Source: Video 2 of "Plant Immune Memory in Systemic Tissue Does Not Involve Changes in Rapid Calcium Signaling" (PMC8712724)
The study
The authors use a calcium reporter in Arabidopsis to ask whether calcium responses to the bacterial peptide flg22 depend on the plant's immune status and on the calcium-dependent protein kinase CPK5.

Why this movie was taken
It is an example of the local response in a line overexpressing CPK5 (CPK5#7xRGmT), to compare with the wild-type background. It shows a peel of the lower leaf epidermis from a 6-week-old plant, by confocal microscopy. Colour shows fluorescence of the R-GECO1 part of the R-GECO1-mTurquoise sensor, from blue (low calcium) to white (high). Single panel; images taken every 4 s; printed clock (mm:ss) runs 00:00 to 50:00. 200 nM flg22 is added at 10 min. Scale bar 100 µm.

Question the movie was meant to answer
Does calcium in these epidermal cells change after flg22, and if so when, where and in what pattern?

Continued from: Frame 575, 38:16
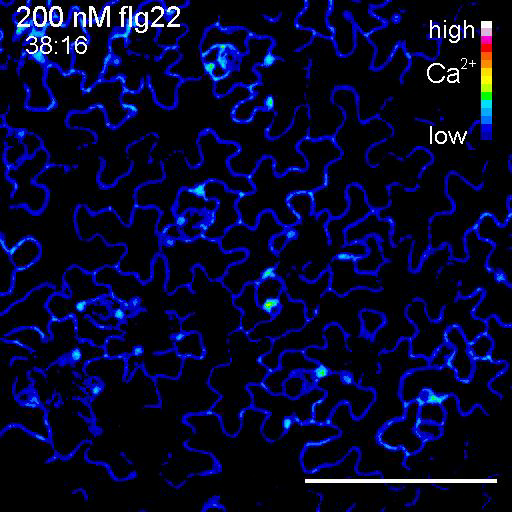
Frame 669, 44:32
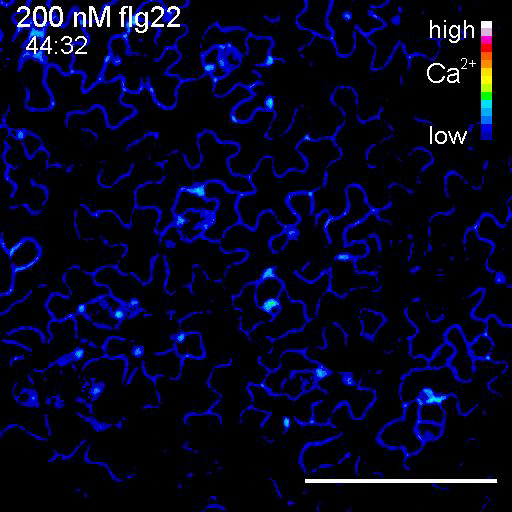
The epidermis has come close to rest. One strong calcium transient at the central stomatal complex shows that the signalling machinery still works locally. Its lower flanking spot climbs from moderate at 38:16 to near the top of the scale by 40:16, falls sharply by 41:20 and is low-to-moderate by 42:24, about four minutes after its previous, weaker flicker.

The partner spot and the bordering pavement do not follow, so even a large rise now stays confined. Neighbours may be desensitised, or the ROS or calcium relay between cells may have weakened; FLS2 is known from other work to be internalised after flg22 binds (PMC3873229), which would lower sensitivity.

The lower-right upper flank rises modestly around 40:16 and eases slowly, while nearby pavement cells show only brief, faint brightenings. Most pavement outlines are back at the level they held just before the peptide and not below it, and the transient still comes near the top of the scale. Loss of sensor by bleaching therefore does not explain the quiet tissue: the pavement has returned to resting calcium.

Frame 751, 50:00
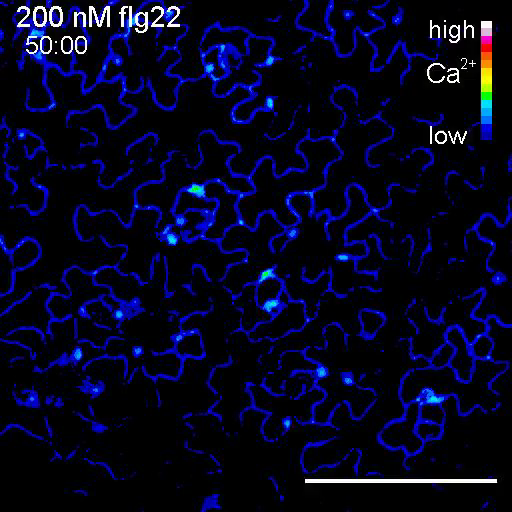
Forty minutes after flg22, calcium signalling persists as slow, confined transients at stomatal complexes while the pavement stays near rest, so "close to rest" in my last note holds for the pavement only. The lower spot of the central complex refires: it climbs through 46:24, nears the upper part of the scale at about 47:12 and is back at its resting level by 49:04. That peak comes about seven minutes after its 40:16 one, against three and a half to four between its preceding peaks, so influx and clearance can still cycle there, though more slowly.

Its partner rises slightly only by 50:00, once the first has cleared. The lower-right flank peaks modestly at 45:28 and a top-centre flank around 46:24–47:12; by 50:00 two spots at the centre-left complex are also slightly up. No bordering pavement follows, which again suggests that relay between cells, or pavement sensitivity, has weakened.

The full pattern is staggered local onset, overlapping cycles across the tissue, then isolated firing. Whether extra CPK5 shapes it needs the wild-type comparison.

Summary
The epidermis detects flg22 and responds with repeated cytosolic calcium transients, reported by R-GECO1 in the thin cytosol around each vacuole. From other work, FLS2–BAK1 opens calcium channels while pumps and exchangers restore rest, and RBOHD is phosphorylated in CPK5-overexpressing lines, linking calcium to ROS (PMC8747291). Before peptide, the calcium signal falls from 00:00 to about 06:00, probably as the tissue recovers from handling; one guard cell fires a brief transient at 02:16.

After addition at 10:00, calcium stays low until about 12:00. The central stomatal complex rises at 12:08 and others by 13:12; pavement is high by 13:28. The first response crosses the field from right to left by 15:28. A second follows the same way, from about 15:36 on the right to about 18:08–18:50 on the left. Later rises are weaker: the right peaks near 19:00, 24:40 and 31:00, the left near 23:20 and 29:40, so the left now leads. By 38:16 firing is mostly isolated, and at 50:00 pavement is at rest while a few stomatal-side spots are slightly raised.

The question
The movie answers clearly that calcium changes, and shows when and where. Responses begin at 12:08, first at scattered stomatal complexes, then in pavement. The pattern is asynchronous oscillation with sweeps across the tissue, ending in confined transients. Frame 14:08 shows half the field active and the rest quiet; 17:04 the second rise; 24:16 continued cycling; 50:00 the near-quiet end. Comparison with 09:04 is fairer than with 00:00, which was already elevated. Most pavement ends at its 09:04 level, so bleaching after that time is small.

The cause is only partly established: timing and local rises implicate flg22, but no mock addition is shown. In the wild-type example (Movie 1) the first rise comes later, with a median half-rise near 17:50 against 13:50 here, and declines slowly with small ripples rather than falling close to rest between peaks. That fits faster, more sharply cycling responses with extra CPK5, but it is one recording each, and peptide mixing could shift onset. Intensities are not ratioed against mTurquoise.

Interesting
1. Stomatal complexes fire before pavement and continue longest, and small cells beside the stoma often lead the guard cells, which fire one after the other. These cells may be more sensitive, or peptide may reach them sooner. The order is secure; sensor-rich cytoplasm may exaggerate brightness. Ratio imaging with labelled flg22 and cell-type-specific FLS2 rescue would test this.

2. Pavement intervals lengthen from about two and a half to three minutes to about six, while one top-centre guard cell still fires every three minutes up to 36:24. Channels or FLS2 signalling may recover more slowly in pavement. I am confident of the slowing, not of its cause. Peptide washout and renewed pulses, with FLS2 imaging, could separate desensitisation from peptide loss.

3. Local fronts advance near 1 µm/s and the whole-field sweeps near 2 µm/s, yet later strong stomatal transients fail to recruit pavement, and the sweep direction reverses. Reversal argues against peptide arrival alone setting the order in later cycles, but separate cell timers could still mimic relay. ROS is a candidate relay, although in flg22-treated leaves ROS was reported to affect the size of the calcium signal rather than its start (PMC8747291). Local flg22 delivery or single-cell ablation, in *rbohd* and with plasmodesmata closed, would help.

